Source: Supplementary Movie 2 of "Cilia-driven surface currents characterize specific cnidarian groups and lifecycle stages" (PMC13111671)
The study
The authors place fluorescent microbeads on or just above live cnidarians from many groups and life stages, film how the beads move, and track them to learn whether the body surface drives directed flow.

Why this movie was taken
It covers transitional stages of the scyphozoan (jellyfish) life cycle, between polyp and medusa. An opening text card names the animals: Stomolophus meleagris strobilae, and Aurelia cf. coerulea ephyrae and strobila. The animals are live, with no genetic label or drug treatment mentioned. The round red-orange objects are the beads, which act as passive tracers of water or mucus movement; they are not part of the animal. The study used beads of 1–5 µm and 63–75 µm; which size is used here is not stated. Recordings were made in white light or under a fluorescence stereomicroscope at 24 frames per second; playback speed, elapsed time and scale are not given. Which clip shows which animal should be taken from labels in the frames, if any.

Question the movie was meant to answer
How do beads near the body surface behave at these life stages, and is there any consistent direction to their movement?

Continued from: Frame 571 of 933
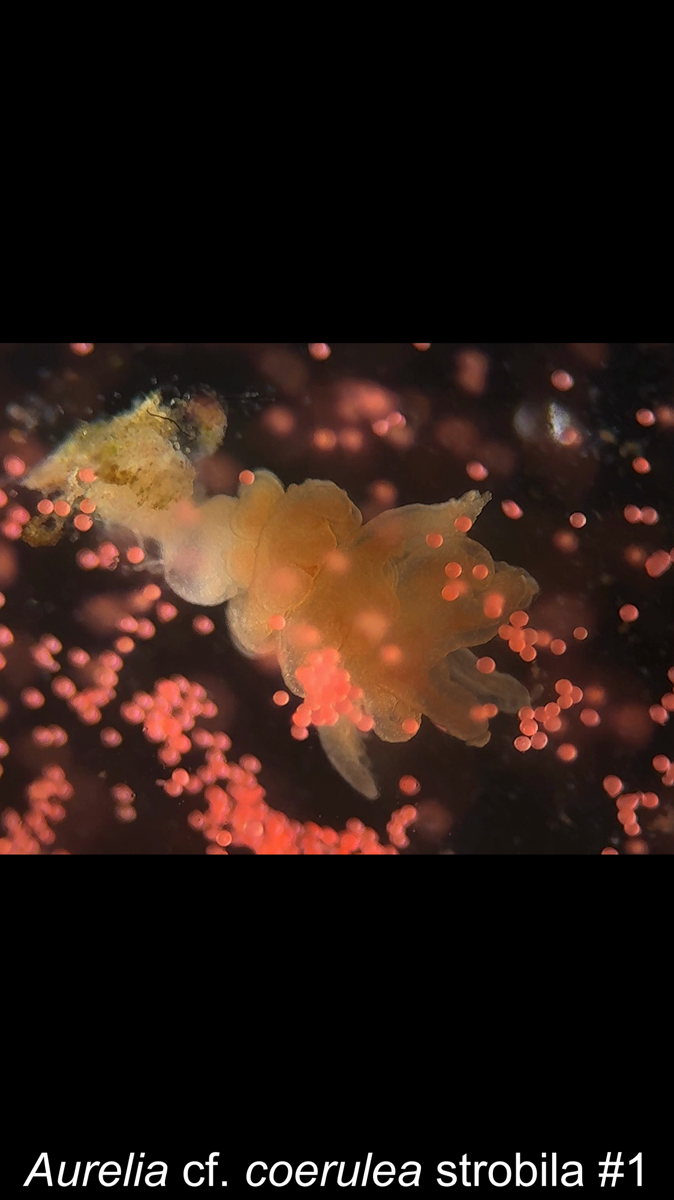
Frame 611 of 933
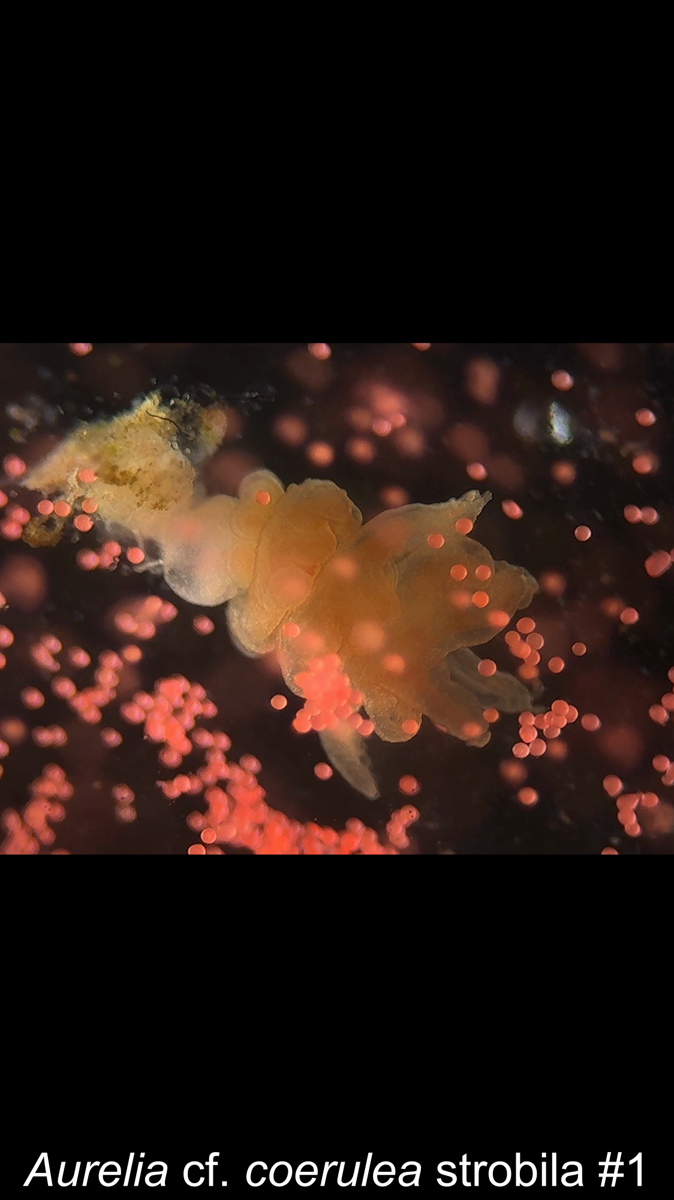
The *Aurelia* strobila continues to move only some beads distally along its surface, a patchiness that fits epidermal cilia whose grip on each bead varies. One sharply focused bead on the terminal disc advances about two of its own diameters toward the lappet tips, slipping past two beads that gain half a diameter or less. The bead at the column's upper edge moves about one and a half, distally and inward across a lobe. The discs and lappets stay still, so neither muscle pulsing nor tissue movement explains these differences.

The surrounding water does not move the same way. Beads beyond the lappets drift mainly crosswise, up to about four diameters, and one below the tips slides crosswise and back toward the base. Simple distal drift is therefore unlikely, although crosswise flow still bends paths over the disc. The mucus-bound-looking clump barely shifts and two beads near the upper lappet stay put, probably stuck or in sheltered, weakly moving water. Distal transport gains modest support here, but remains weaker than in *Stomolophus*.

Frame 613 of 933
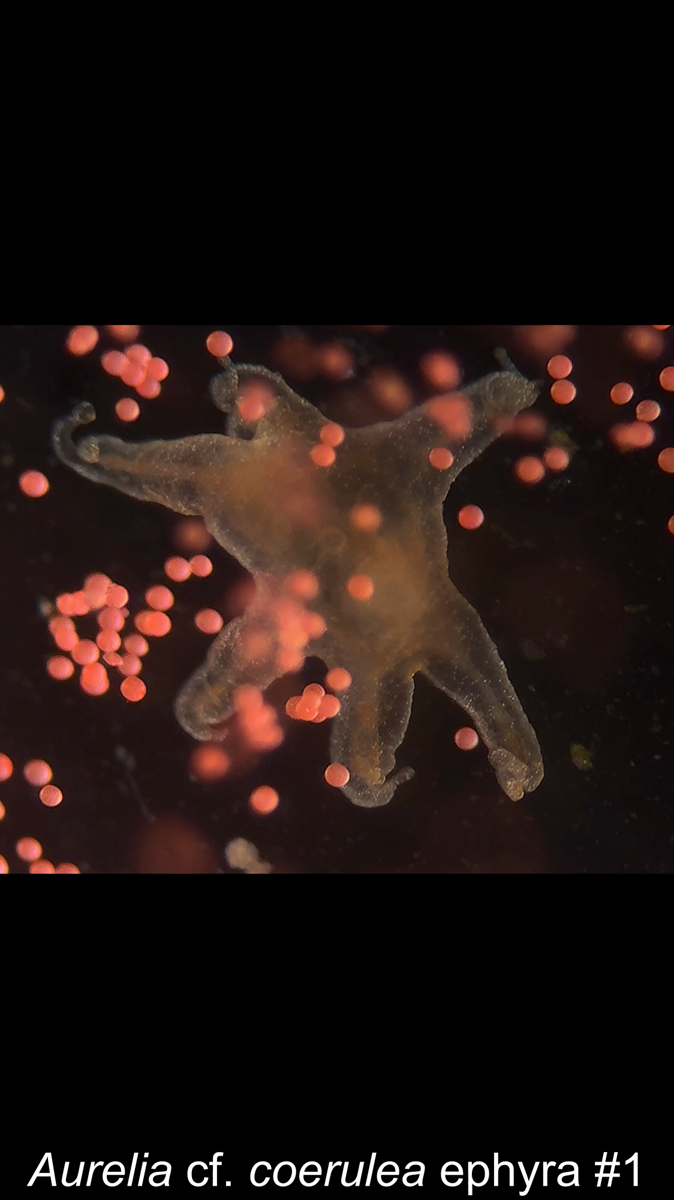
The system is now an *Aurelia* ephyra, the free juvenile that strobilation releases, so this is a cut to a later stage and not a change in the strobila. Without a stalk, the useful axis becomes centre to margin. Tapering arms radiate from a thicker, brownish centre that probably contains the stomach. Six or so can be made out, several ending in curled lappets, probably bent by muscle or folded beneath the body.

If the strobila's surface current persists after release, beads should move between the centre and arm tips while the arms stay still. In adult *Aurelia*, cilia on the outer bell surface are known to carry mucus and trapped particles toward the margin, but which face is upward here is unclear.

Beads lie over the disc, along one arm and in the gaps between arms. Many over the body are blurred, probably suspended above the epidermis, so they would report surface flow poorly. A compact bead cluster between two arms may be bound by mucus. No transport or pulse is shown yet.

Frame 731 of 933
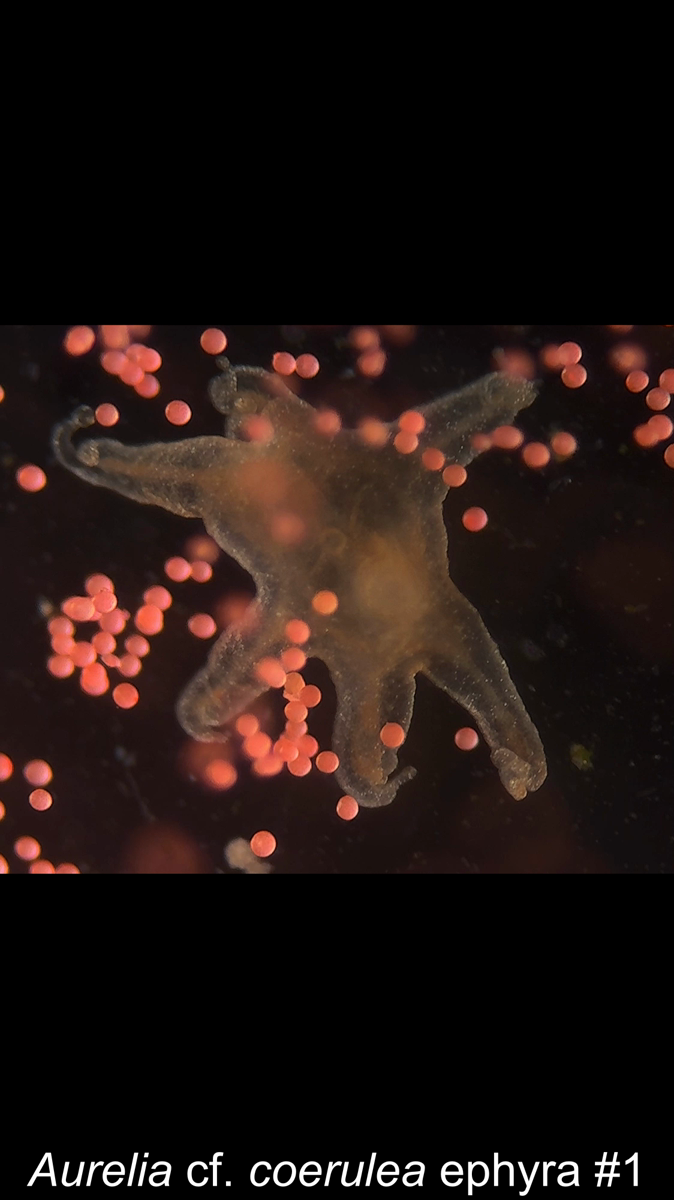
The *Aurelia* ephyra is driving an outward surface flow from its centre, most likely with epidermal cilia, so directed transport is present in a free juvenile too. One bead crosses the disc and runs onto an arm, about six of its own diameters, while a pair near the opposite margin travels the other way and passes off the body between two arms. Another bead heads out along a third arm. Uniform drift cannot send beads in opposite directions, and the arms stay almost still, which rules out pulsing over this interval.

One central bead creeps at first, then speeds up toward the margin, as expected where flow diverges. Outward flow must be replaced, probably by water drawn down from above. Some blurred beads sharpen as they approach the body, which fits this or simple settling, and a few still drift sideways. The cluster between arms loosens as it moves outward, weakening my suggestion of firm mucus binding. Beads beside the animal barely move.

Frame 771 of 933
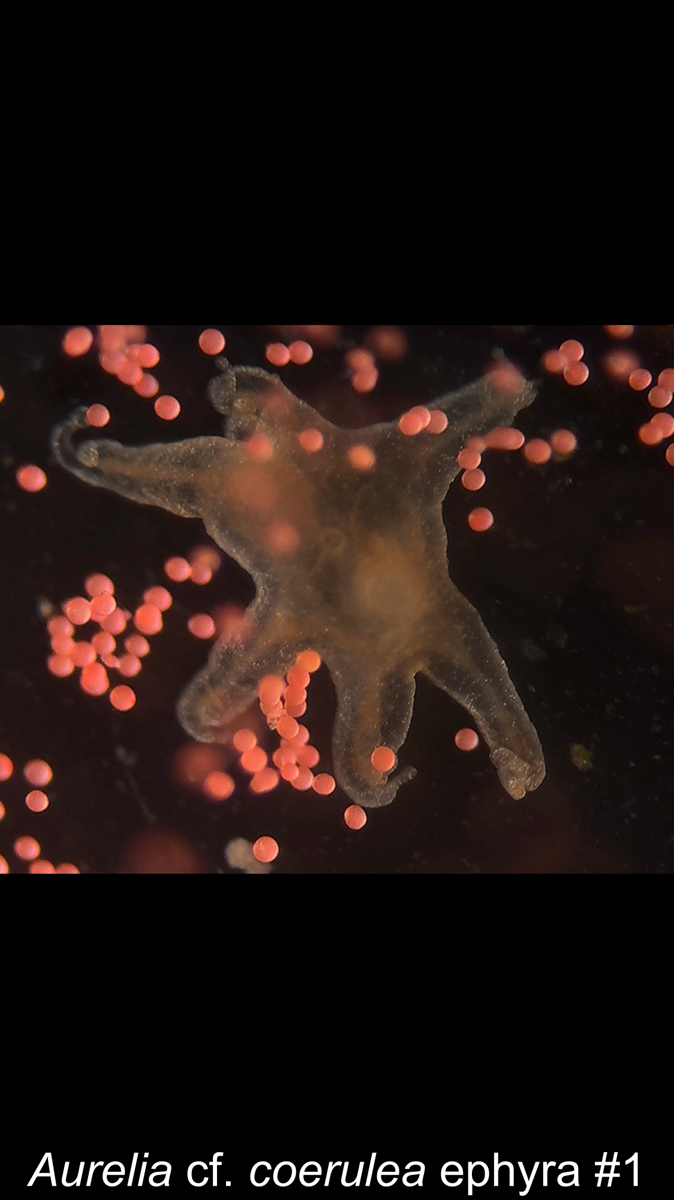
The *Aurelia* ephyra keeps clearing its disc outward without a pulse, and beads pile up at the edge. The bead that had started near the centre travels about two and a half of its own diameters to the notch between two arms, slowing slightly as it arrives. The beads just ahead gain progressively less, about two diameters, and those farthest out one or less, so the file shortens and crowds there. Such slowing is expected where water leaves the ciliated surface, though collisions or mucus may also hold beads back; ragged material among them leaves some mucus binding possible.

On the far side, at the base of another arm, beads that had drifted inward while blurred are now sharp and move outward, two of them slipping about one to one and a half diameters to the disc's edge. That reversal fits beads carried in above the surface, reaching the ciliated layer and joining its outflow, and it favours replacement inflow over simple settling. A bead on a third arm also creeps toward its tip, so the outflow still diverges while the arms hold still.

Blurred beads beside that arm still drift slightly inward over the disc, and one sharpens, as if entering the same path; settling with sideways drift remains possible for these.

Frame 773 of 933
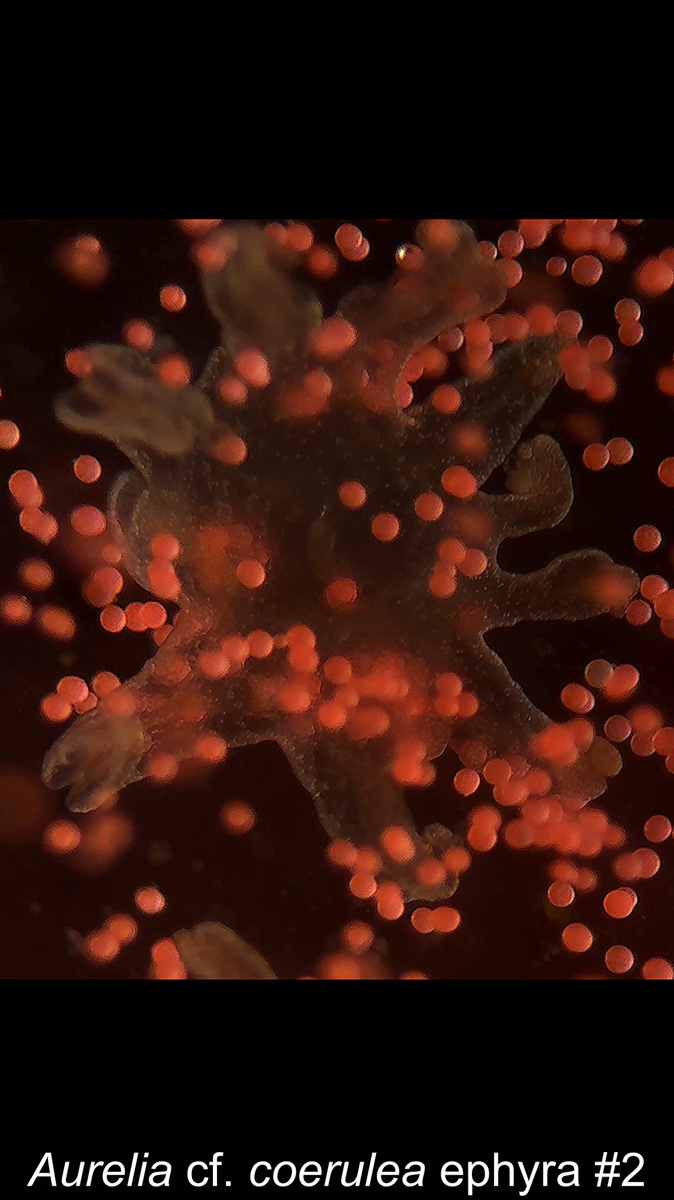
The system is now a second *Aurelia* ephyra, so the change is a cut between animals and not a response of the first. It serves as a replicate: if outward transport belongs to the epidermis at this stage, beads should again leave the centre toward several margins while the tissue holds still.

This animal's broad disc bears more visible arms than the first. Some end in notched or paired lobes, probably lappets, and several tips look thick and folded, perhaps curled by muscle. No manubrium can be identified confidently, so which face is upward remains unclear.

Beads are much denser here, forming a band across one side of the disc and crowding around several arms, while the centre carries fewer. A cleared centre would fit outward ciliary flow, but uneven deposition could look the same, and the band still lies on the body. Many beads are blurred and probably suspended above it. No transport or pulse is shown yet.

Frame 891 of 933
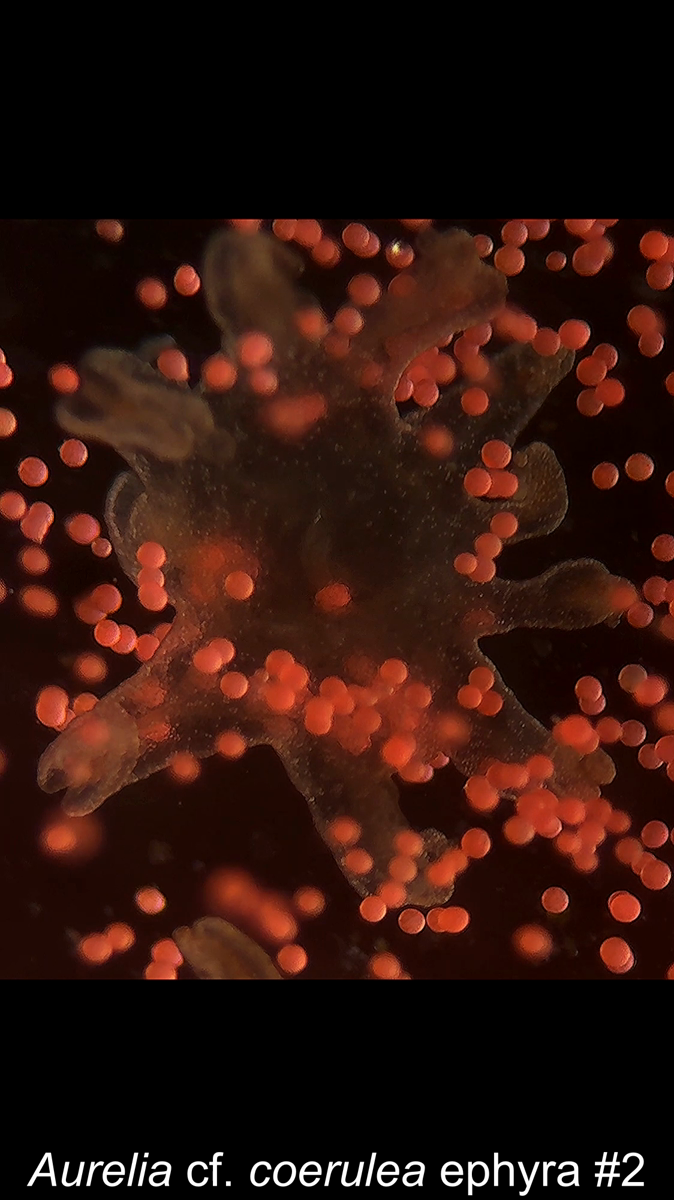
The second *Aurelia* ephyra also moves beads outward from its disc, so the current recurs in a second animal, and epidermal cilia remain the likeliest motor. Two beads near the centre cross toward one margin, about four to four and a half of their own diameters, spreading apart as they go to neighbouring gaps between arms, where they slow and join other beads. The dense band creeps only about half to one and a half diameters toward another margin. The arms hold still without a pulse, so neither tissue motion nor a single drift explains these diverging paths. The centre empties further, supporting flow rather than uneven deposition as its cause.

The water above behaves differently: blurred beads drift crosswise, including one that crosses the gap between arms for many diameters, and a sharper bead there approaches an arm's edge. Background flow, or inflow replacing the outgoing layer, could do this. Two blurred beads over the central disc hardly move; they may be stuck, or beneath or inside the translucent body, so their stillness need not mean idle cilia.

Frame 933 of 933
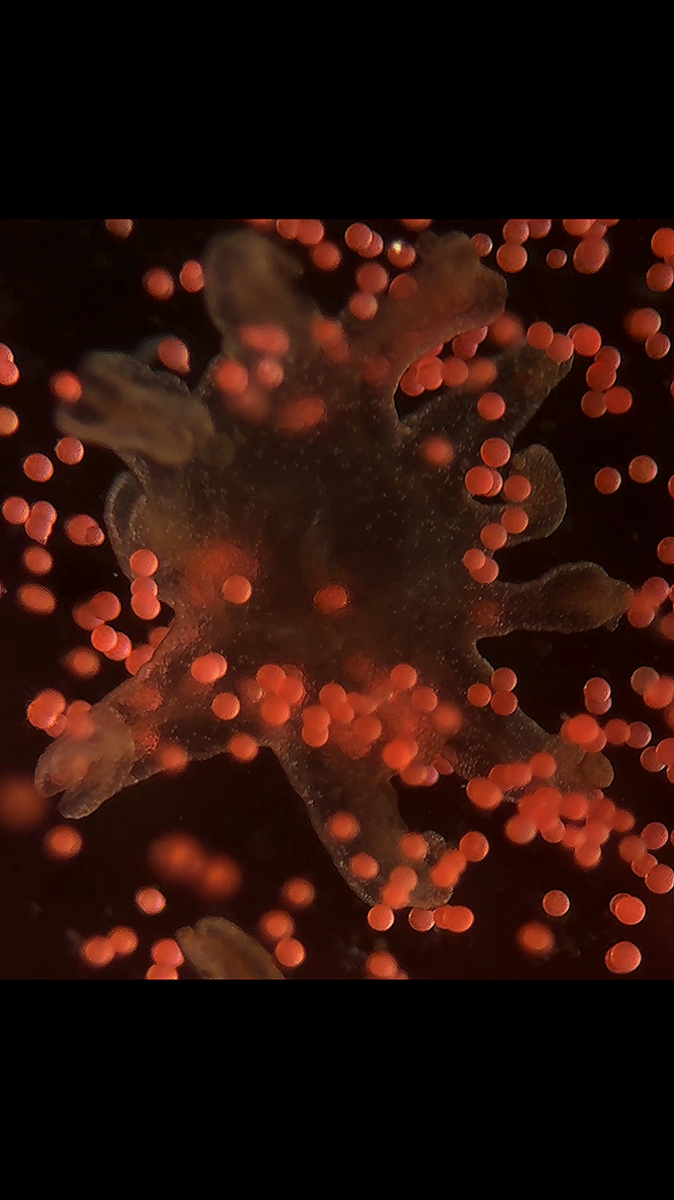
The second *Aurelia* ephyra continues to carry beads outward while its arms hold still, as expected of steadily beating epidermal cilia, but transport is slow near the margin. Beads at neighbouring arm bases advance about half of their own diameter, and a small stack at the opposite margin slips outward about as far. One bead by the dense band moves nearly a full diameter toward the edge. The band itself only creeps, probably slowed by crowding, mucus or weak flow at the margin.

Strongly blurred beads outside the disc travel two to three diameters past an arm tip, while a sharp bead beneath one of them barely moves. They run alongside the animal, not inward, so background drift explains them better than replacement inflow.

One fairly sharp bead near the centre hardly moves, so adhesion or locally weak flow is likely there. The recording ends without a visible pulse; cilia themselves are never resolved, so ciliary drive remains an inference.

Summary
The epidermis of these transitional jellyfish stages moves a thin surface layer, most likely by many continuously beating cilia. In the first *Stomolophus* strobila (frames 153–301), beads climbed from the column toward the terminal ephyra, crossing furrows between discs. They climbed about as fast while the terminal lappets closed and reopened in a burst of five contractions (about 195–241) as in the quiet stretch after it, and against a baseward sinking of the upper body. The other animals showed no clear pulse. The second strobila (303–451) repeated the transport, with beads over the column advancing three to six diameters in its last 30 frames and those farther outside scarcely moving. In the *Aurelia* strobila (453–611) a crosswise water drift carried most mobile beads, but a few on the surface ran distally, one of them against the drift. In two free *Aurelia* ephyrae (613–771 and 773–933), beads left the centre toward several margins, slowing and crowding at notches and arm bases, while the arms held nearly still. Mucus probably held some beads back. Each group of frames is a separate animal, so the sequence compares stages and does not follow one developing individual. Cilia were never resolved.

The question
The movie answers partly. Beads near the surface move in a consistent direction: base to free end in strobilae, centre to margin in ephyrae. Support is strongest in *Stomolophus* (frames 155–301 and 303–451), where beads moved against the tissue shift or past nearly still tissue, and where contractions came and went without changing bead speed much. The first ephyra (613–731) is also strong, because beads leaving in opposite directions rule out uniform drift; the second (773–891) agrees, though less cleanly. The *Aurelia* strobila (453–611) gives only modest support, since most mobile beads followed the crosswise drift and others stayed put. Ciliary drive is inferred: there is no killed or cilia-arrested control, few animals are shown, and speed cannot be calibrated. In the companion movie, beads on two species labelled as lacking ciliary currents (*Isis*, *Millepora*) stayed put, so resting beads need not wander by themselves, but these are different animals.

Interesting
1. Beads crossed furrows between developing discs (frames 273–301). Ciliary beat direction may therefore be aligned along the whole strobila, with the polyp's axis becoming the ephyra's centre-to-margin axis after release. I am fairly confident of the crossing, but the shared polarity is a guess. Staining basal bodies and cilia across disc boundaries, before and after release, would test it.

2. The attached terminal ephyra already pulsed in rapid bursts (195–241), yet surface transport ran on at a similar speed. Muscle and cilia may therefore move water independently at this stage. I am confident of the pulses and of the steady climb; the independence is a guess from one animal. Blocking contraction with a muscle relaxant that spares cilia, while tracking beads, would test it.

3. Some blurred beads drifted inward above the first ephyra (613–731), came into focus, then turned outward at an arm base (731–771). This may be replacement water drawn in above the surface and joining the outflow, which could aid gas exchange or feeding. Confidence is moderate, because only a few beads showed the turn and depth was judged from focus alone. Neutrally buoyant tracers filmed from the side, with live and cilia-arrested animals, would test it.

